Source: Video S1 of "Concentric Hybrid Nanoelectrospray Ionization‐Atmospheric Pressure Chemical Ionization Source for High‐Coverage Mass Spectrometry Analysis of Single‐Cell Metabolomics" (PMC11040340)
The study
The authors build an ion source that combines two ionization modes around one pulled glass capillary, and use it to measure metabolites in single cultured cancer cells and in small regions of tumour tissue by mass spectrometry.

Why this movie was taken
It documents the sampling step before mass spectrometry, in which material is taken from one cell. The text cites it for MCF7 cells (a human breast cancer line), grown in a dish; the caption does not name the cells. It is a single-panel light microscope view, with no fluorescent marker or treatment mentioned. The long object entering from the left is probably the glass sampling capillary; the paper's emitter capillary has a pulled tip of 2–3 µm, but the sampling details are in the supplement. No clock or scale bar is visible in the two frames seen, and the frame interval is not stated. Many of the file's frames are repeats.

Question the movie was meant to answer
What happens to the chosen cell, its neighbours and the tip during sampling of a single cell?

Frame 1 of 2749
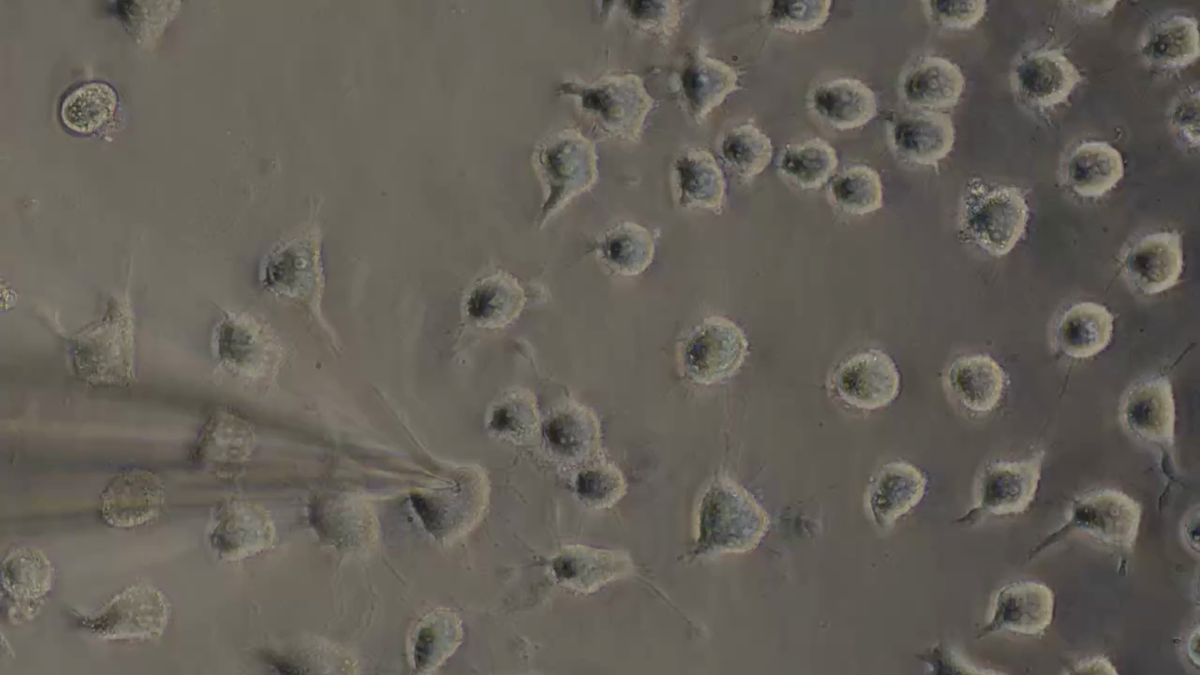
Adherent cancer cells, probably MCF7, sit here as separate metabolic compartments, each holding its own pool of amino acids, nucleotides, lipids and other small molecules behind a plasma membrane. That membrane and its transporters keep the pool distinct from the medium, while enzymes turn many metabolites over within seconds to minutes, so sampling has to be quick and confined to one cell. The experiment is about to test whether a fine glass capillary can take material from a single cell while leaving its neighbours alone.

The culture is sparse: most cells stand alone or in twos and threes, with rounded, granular bodies, and several keep thin processes that are probably adhesions or retraction fibres on the dish. MCF7 usually forms flatter epithelial islands, so this rounding may reflect low density, recent plating or time out of the incubator. A few cells have blebbed or grainy edges and may be stressed.

The probable capillary slopes down over several cells, which remain visible beneath its blurred shaft, and its tip already meets one target. That cell still has a continuous outline and a full body, so no large loss of contents is evident. Whether the tip presses on the membrane or has pierced it cannot be told from this view.

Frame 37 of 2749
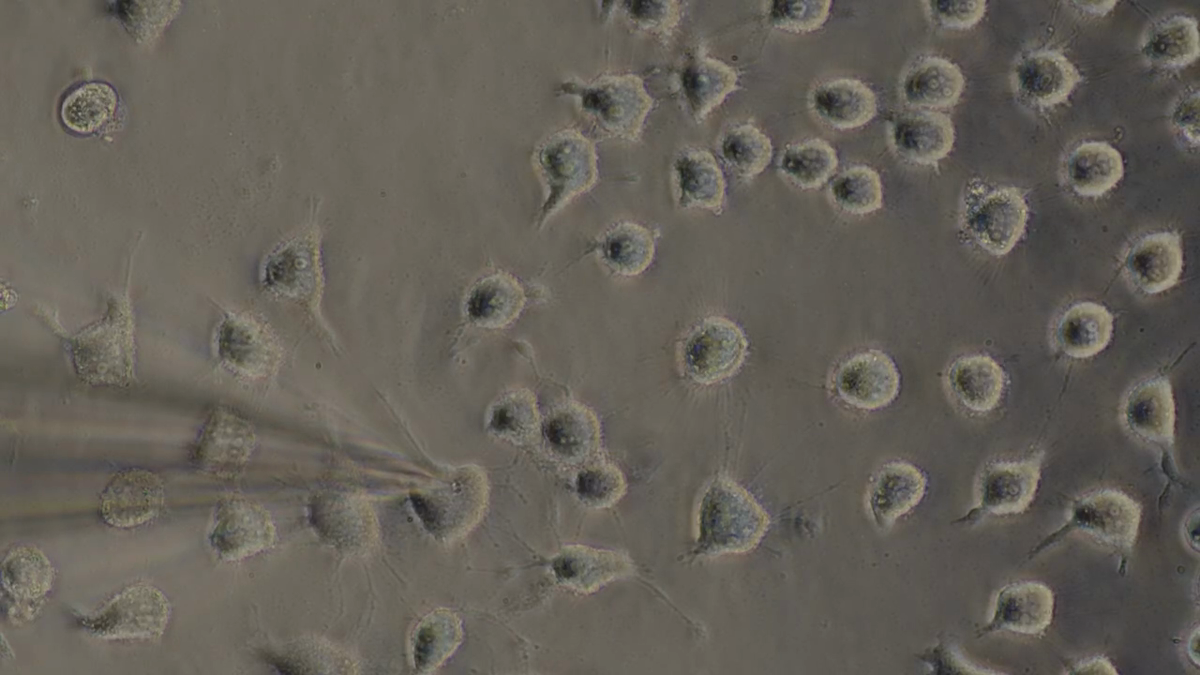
Fluid is probably starting to enter the capillary while the target cell keeps its shape. A faint boundary inside the glass moves back from the tip over these frames, to about half a target-cell width behind it, while the glass itself stays put. It looks like the edge of a liquid column, pulled in by suction or by capillary action in the narrow bore. The fluid could be medium from around the tip, cytosol from the cell, or both, because nothing here labels its source.

The target's rounded far edge, its body beside the tip and the long process rising from its near shoulder all hold. A plasma membrane can dent under a fine tip, or seal around it, without collapsing, so this fits either light contact or a small puncture.

The neighbours, including those beneath the shaft, neither shift nor round up further, which suggests that the shaft passes above them without dragging on them. The blebbed cell far from the tip also keeps its blebs, so its condition predates this interval. Fine processes look clearer all across the dish, which points to better image detail rather than new outgrowth.

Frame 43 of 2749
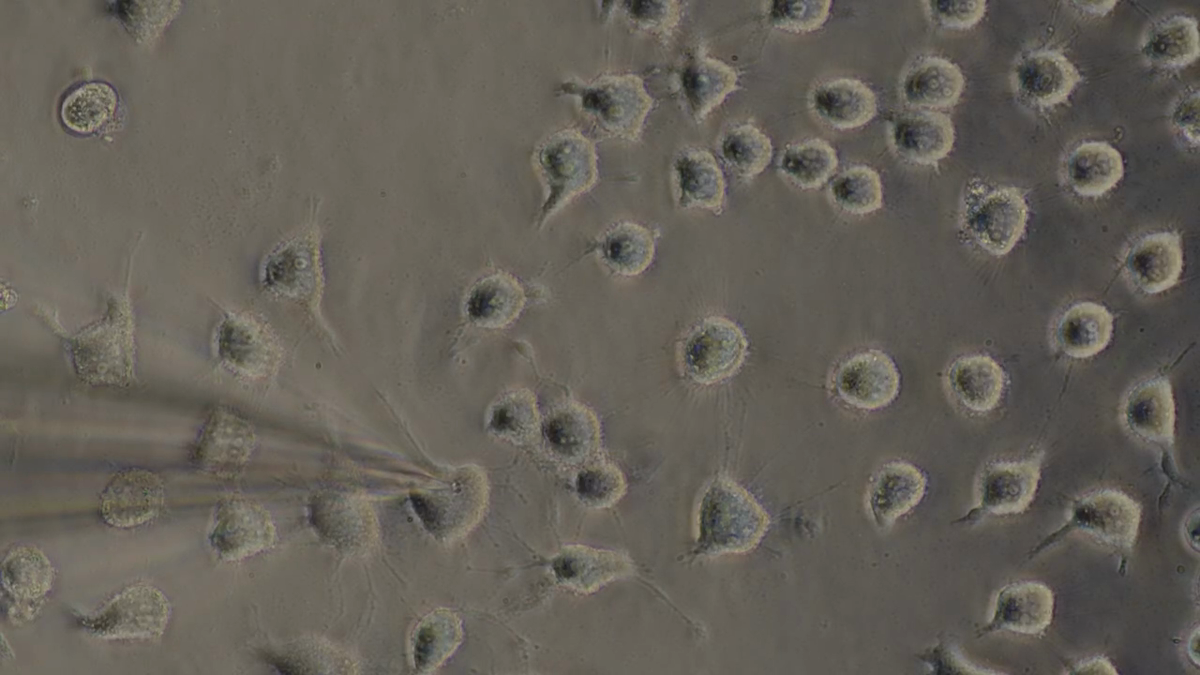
The boundary inside the capillary is still creeping away from the tip, so fluid is probably still entering slowly, but the step over these few frames is small. It alters the look of the glass near the tip, which should not be read as the tip advancing into the cell. The target cell keeps its volume and its grip on the dish: its rounded far edge and the long process at its near shoulder hold their shape. Whether the incoming fluid is medium or cytosol cannot be told.

The other cells also hold still. Well away from the capillary, the rounded bodies, the vacuole-like spots inside some of them and their thin attachment processes all stay in place, so nothing suggests that contact with one cell is disturbing the rest of the culture. Crawling and process remodelling in cultured epithelial cells usually take minutes, so stillness over such a short stretch says little about their health.

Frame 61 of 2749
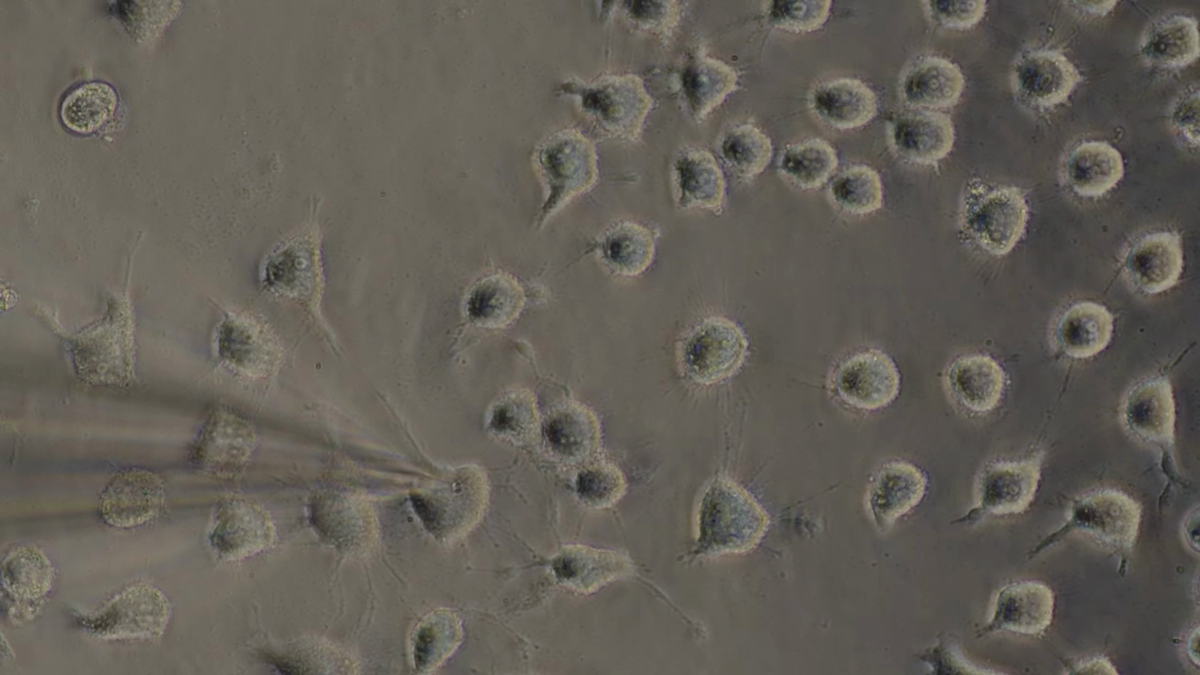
Fluid probably continues to enter the capillary: the boundary in its bore slides farther from the tip, to about two thirds of a target-cell width behind it, while the tip keeps its place over the cell. The target itself remains anchored, with its body, rounded far edge and long process as before. A fine bore holds little close to its tip, so the amount taken in is small compared with the cell, and even cytosol leaving at this rate would hardly change the cell's outline. Medium drawn from around the tip would look the same.

The neighbours keep their outlines and attachments, including the rounded cells and fine processes far from the tip. Because many of the movie's frames are repeats, this stretch may cover very little real time, so it cannot show that the cell tolerates prolonged contact or that its membrane is unbroken.

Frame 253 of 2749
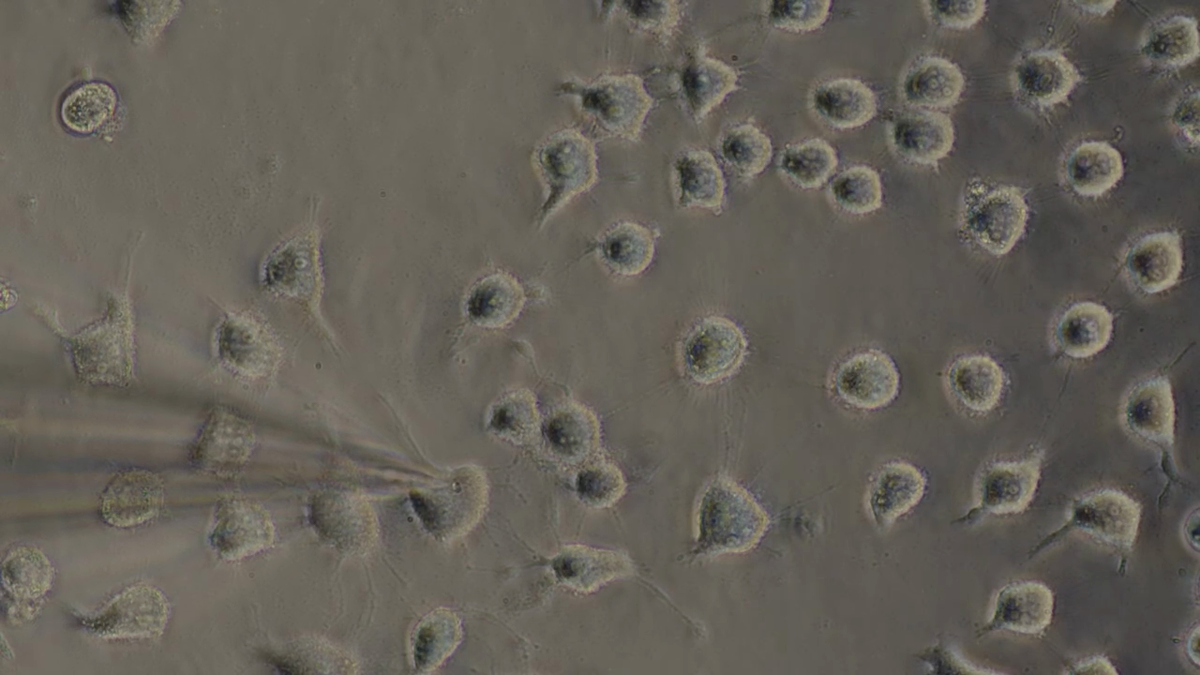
Fluid entry into the capillary slows over this stretch. The boundary in the bore moves from about two thirds to about four fifths of a target-cell width behind the tip, most of it early, and then nearly stops. A conical bore widens away from the tip, so the same inflow moves the boundary less and less, and a falling driving pressure would slow it too.

The target cell shows no visible response: its body neither shrinks nor swells, no blebs form, and the far edge and long process stay in place with the tip resting on it. In other cultured cells, a wide membrane tear lets in calcium and water and often causes swelling or blebbing within seconds to minutes. The lack of both argues against a large unsealed wound, though repeated frames may make the real time short. A small puncture, or uptake of medium alone, remains possible.

The neighbours, both beneath the shaft and far away, also keep their shapes and attachments, so there is still no sign of disturbance beyond the target.

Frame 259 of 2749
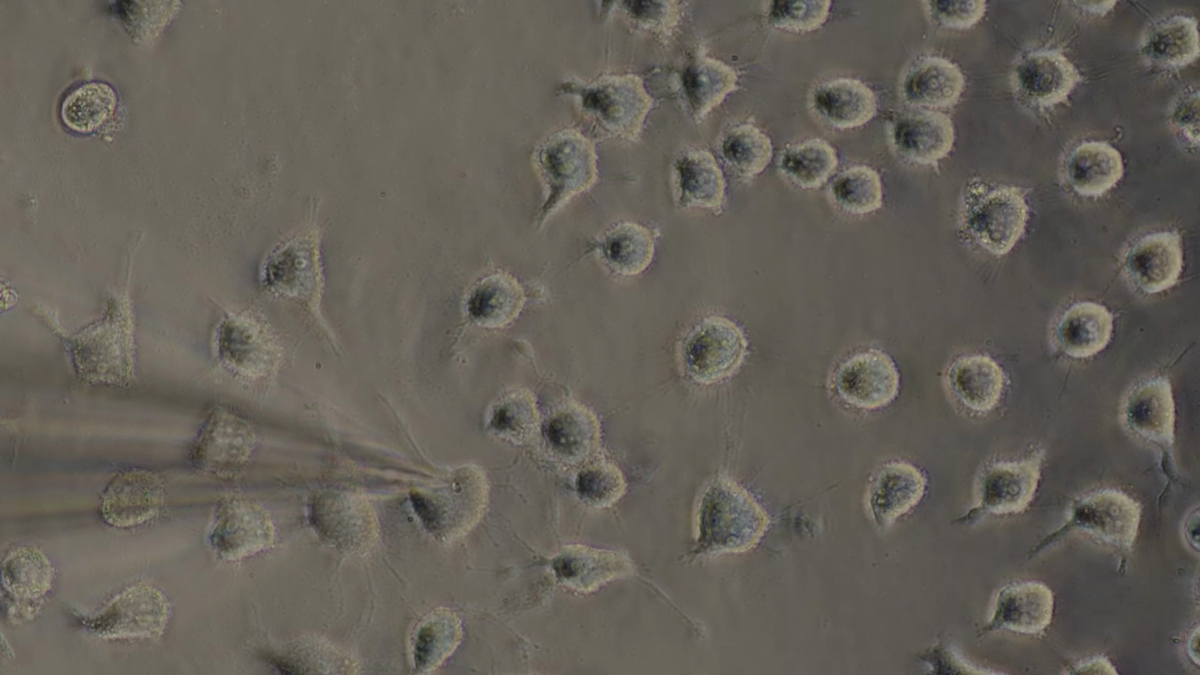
The target cell did not visibly change: it keeps its volume, its rounded far edge and its long process, with the capillary tip still resting on it. The boundary in the capillary's bore also holds its place, so the inflow seen earlier has paused or become too slow to see. This short stretch cannot separate surface contact from a sealed puncture or from loss of small metabolites too slight to alter the cell's shape.

The neighbours give the same reading. The small differences among the rounded cells far from the tip are in fine grain and contrast, while their outlines, internal vacuole-like spots and attachment processes stay in place, so they are not evidence of a response spreading through the culture.

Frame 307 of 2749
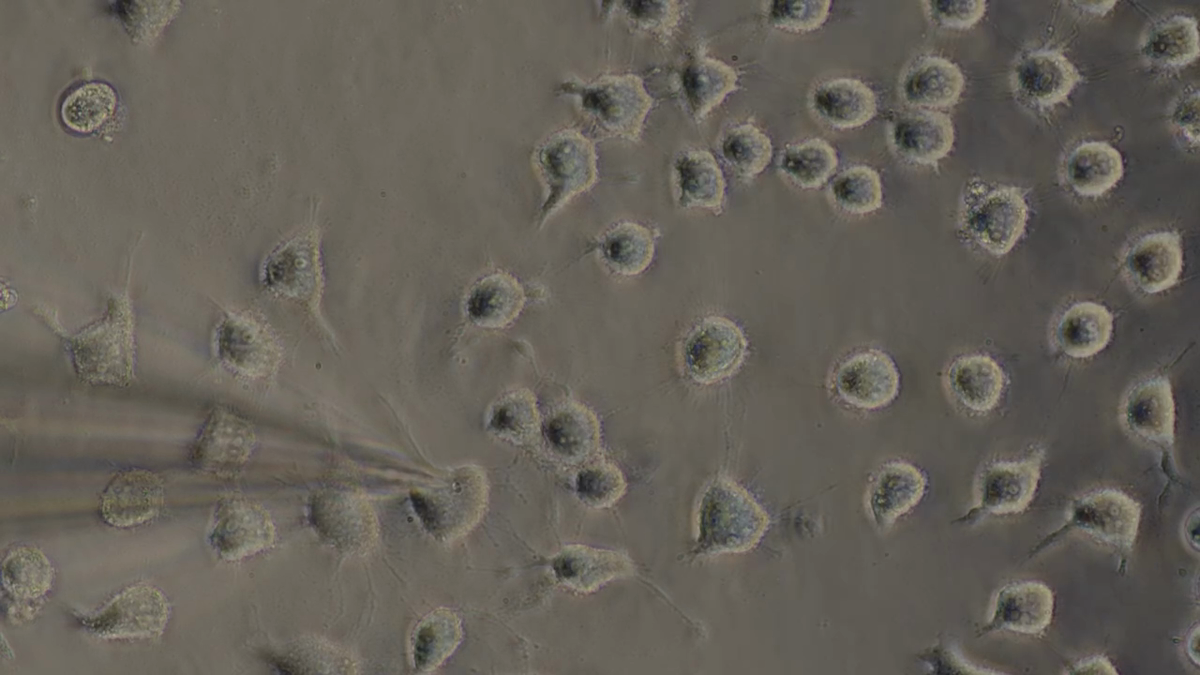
The target cell did not visibly change: its body, rounded far edge and long process keep their shape with the capillary tip still resting on it, and no brief dent, shrinkage or recovery occurs along the way. The boundary in the capillary's bore is stationary too, so pressure across it is probably balanced and little or no fluid moves through the tip. Contact still cannot be told from a sealed puncture.

The neighbours stay equally still. The rounded and spindle-like cells far from the tip keep their outlines, surface blebs and attachment processes, with only fine grain varying, so nothing points to a response beyond the target.

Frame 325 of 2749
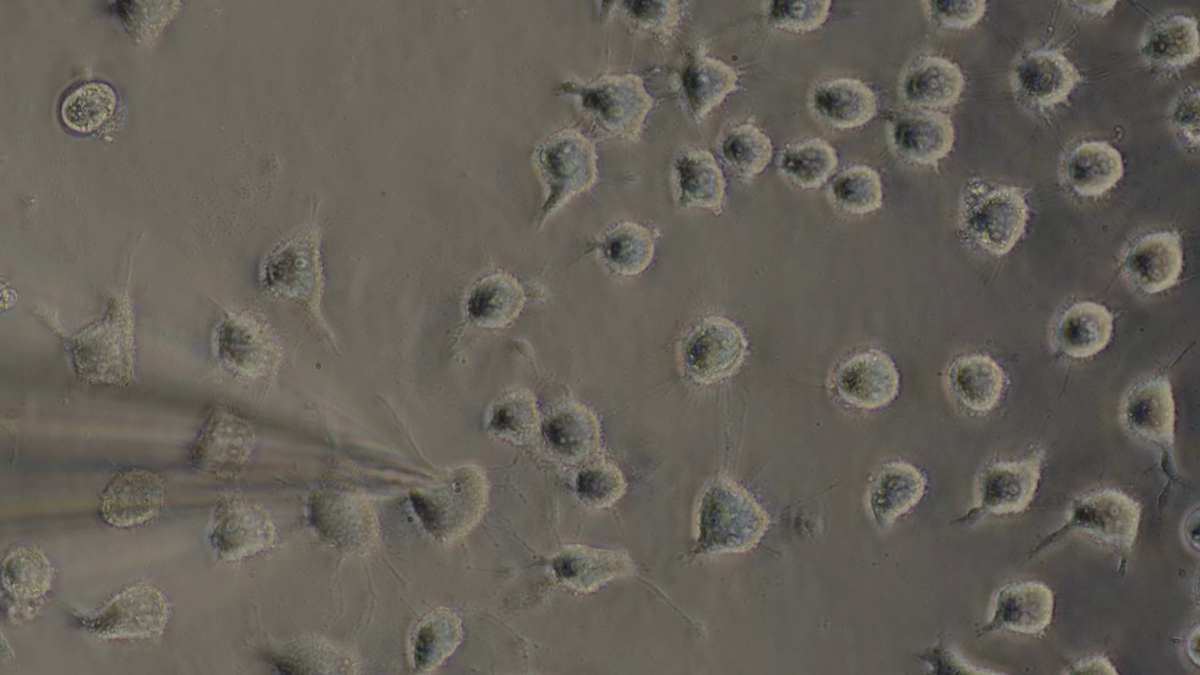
The target cell did not visibly change: it keeps its volume, rounded far edge and long process, and the capillary tip rests at the same place on its body throughout. The boundary in the bore moves by a barely detectable amount, so almost no fluid passes the tip, and this short stretch adds nothing that would separate surface contact from a sealed puncture.

The neighbours, beneath the shaft and far from the tip, also hold their outlines, attachment processes and internal vacuole-like spots. The largest differences, among isolated cells well away from the capillary, are only in fine grain and contrast, so they do not indicate a response to sampling.

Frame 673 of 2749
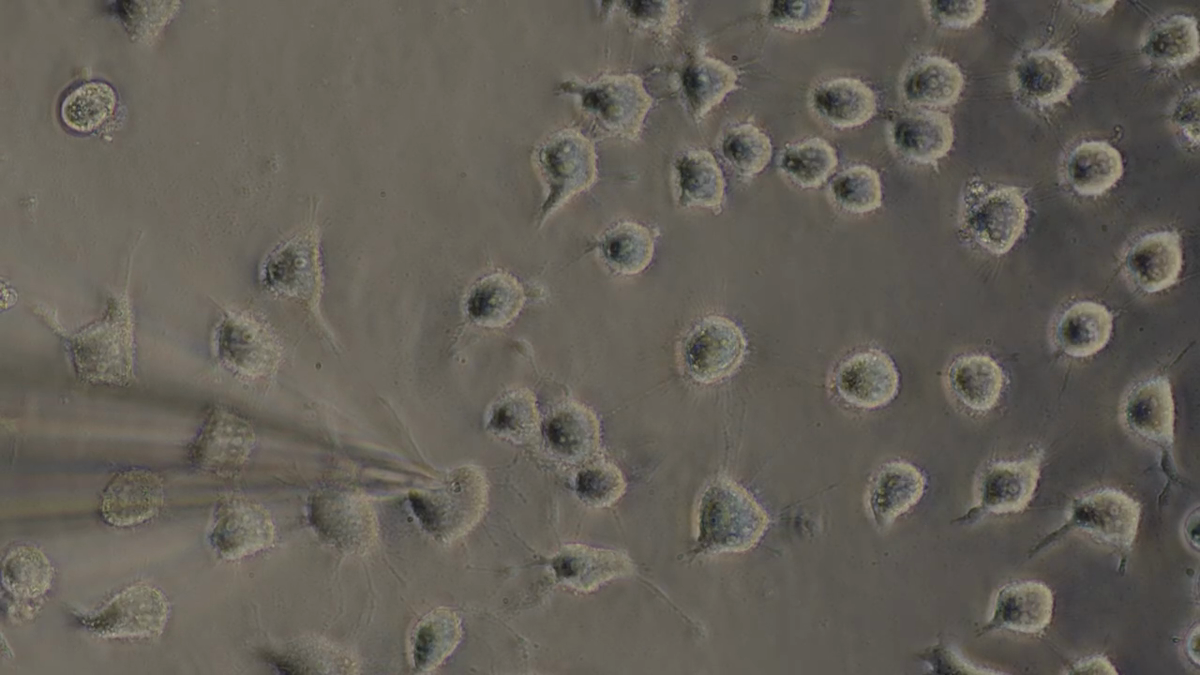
Fluid entry into the capillary resumes, in pulses. The boundary in the bore moves back from about 0.8 to 0.9 of a target-cell width behind the tip between about frames 330 and 380, then steps to slightly more than one cell width near frame 480. In a cone this roughly doubles the filled volume, yet the glass stays in place, so the movement is inside it. Brief suction pulses, or a column that sticks and then slips along the wall, could produce such steps.

The target cell keeps its volume, rounded far edge and long process, so either the volume taken from it is still small or much of the fluid is medium. Around frames 540 to 575 the glass near the tip blurs and recovers while the cell stays sharp, which suggests a small change in tip height. The distinct spot under the tip stays sharp then, so it probably belongs to the cell.

The neighbours beneath the shaft and the isolated cells far from it keep their outlines, blebs and attachment processes, so contact with one cell still has no visible effect on the others.

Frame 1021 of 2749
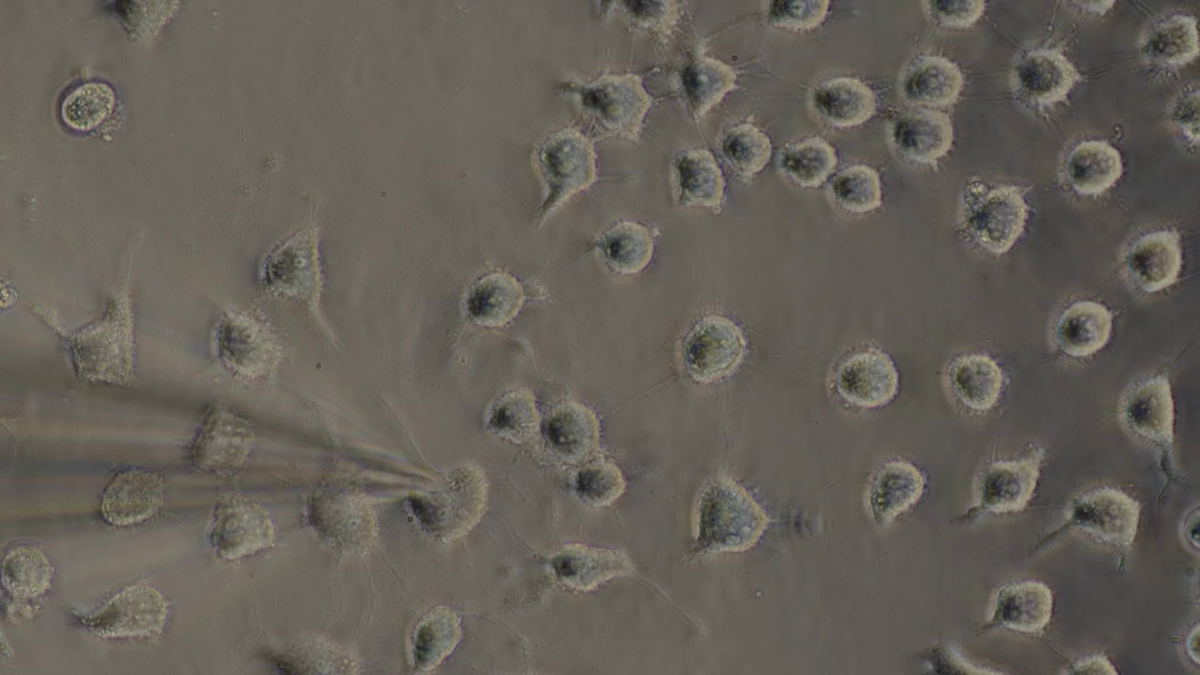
The target cell holds its outline and its grip on the dish while fluid entry into the capillary slows almost to a stop: the boundary in the bore gains only a few percent in distance. Its interior begins to look different late in this interval. Two round bodies become visible in the part away from the tip, and the single distinct spot under the tip starts to break up into several granules.

The focal plane is drifting at the same time, because small specks on bare dish fade together. Round bodies also appear in neighbouring cells, so those in the target may be vacuoles or nucleoli coming into focus rather than new structures. The break-up of the spot sits exactly under the tip and could be a local effect of pressing or puncture, but focus alone could also do it.

The neighbours beneath the shaft and the isolated cells farther away keep their outlines, blebs and main attachment processes. Some of the finest fibres fade in several places at once, which fits the focus drift better than retraction.

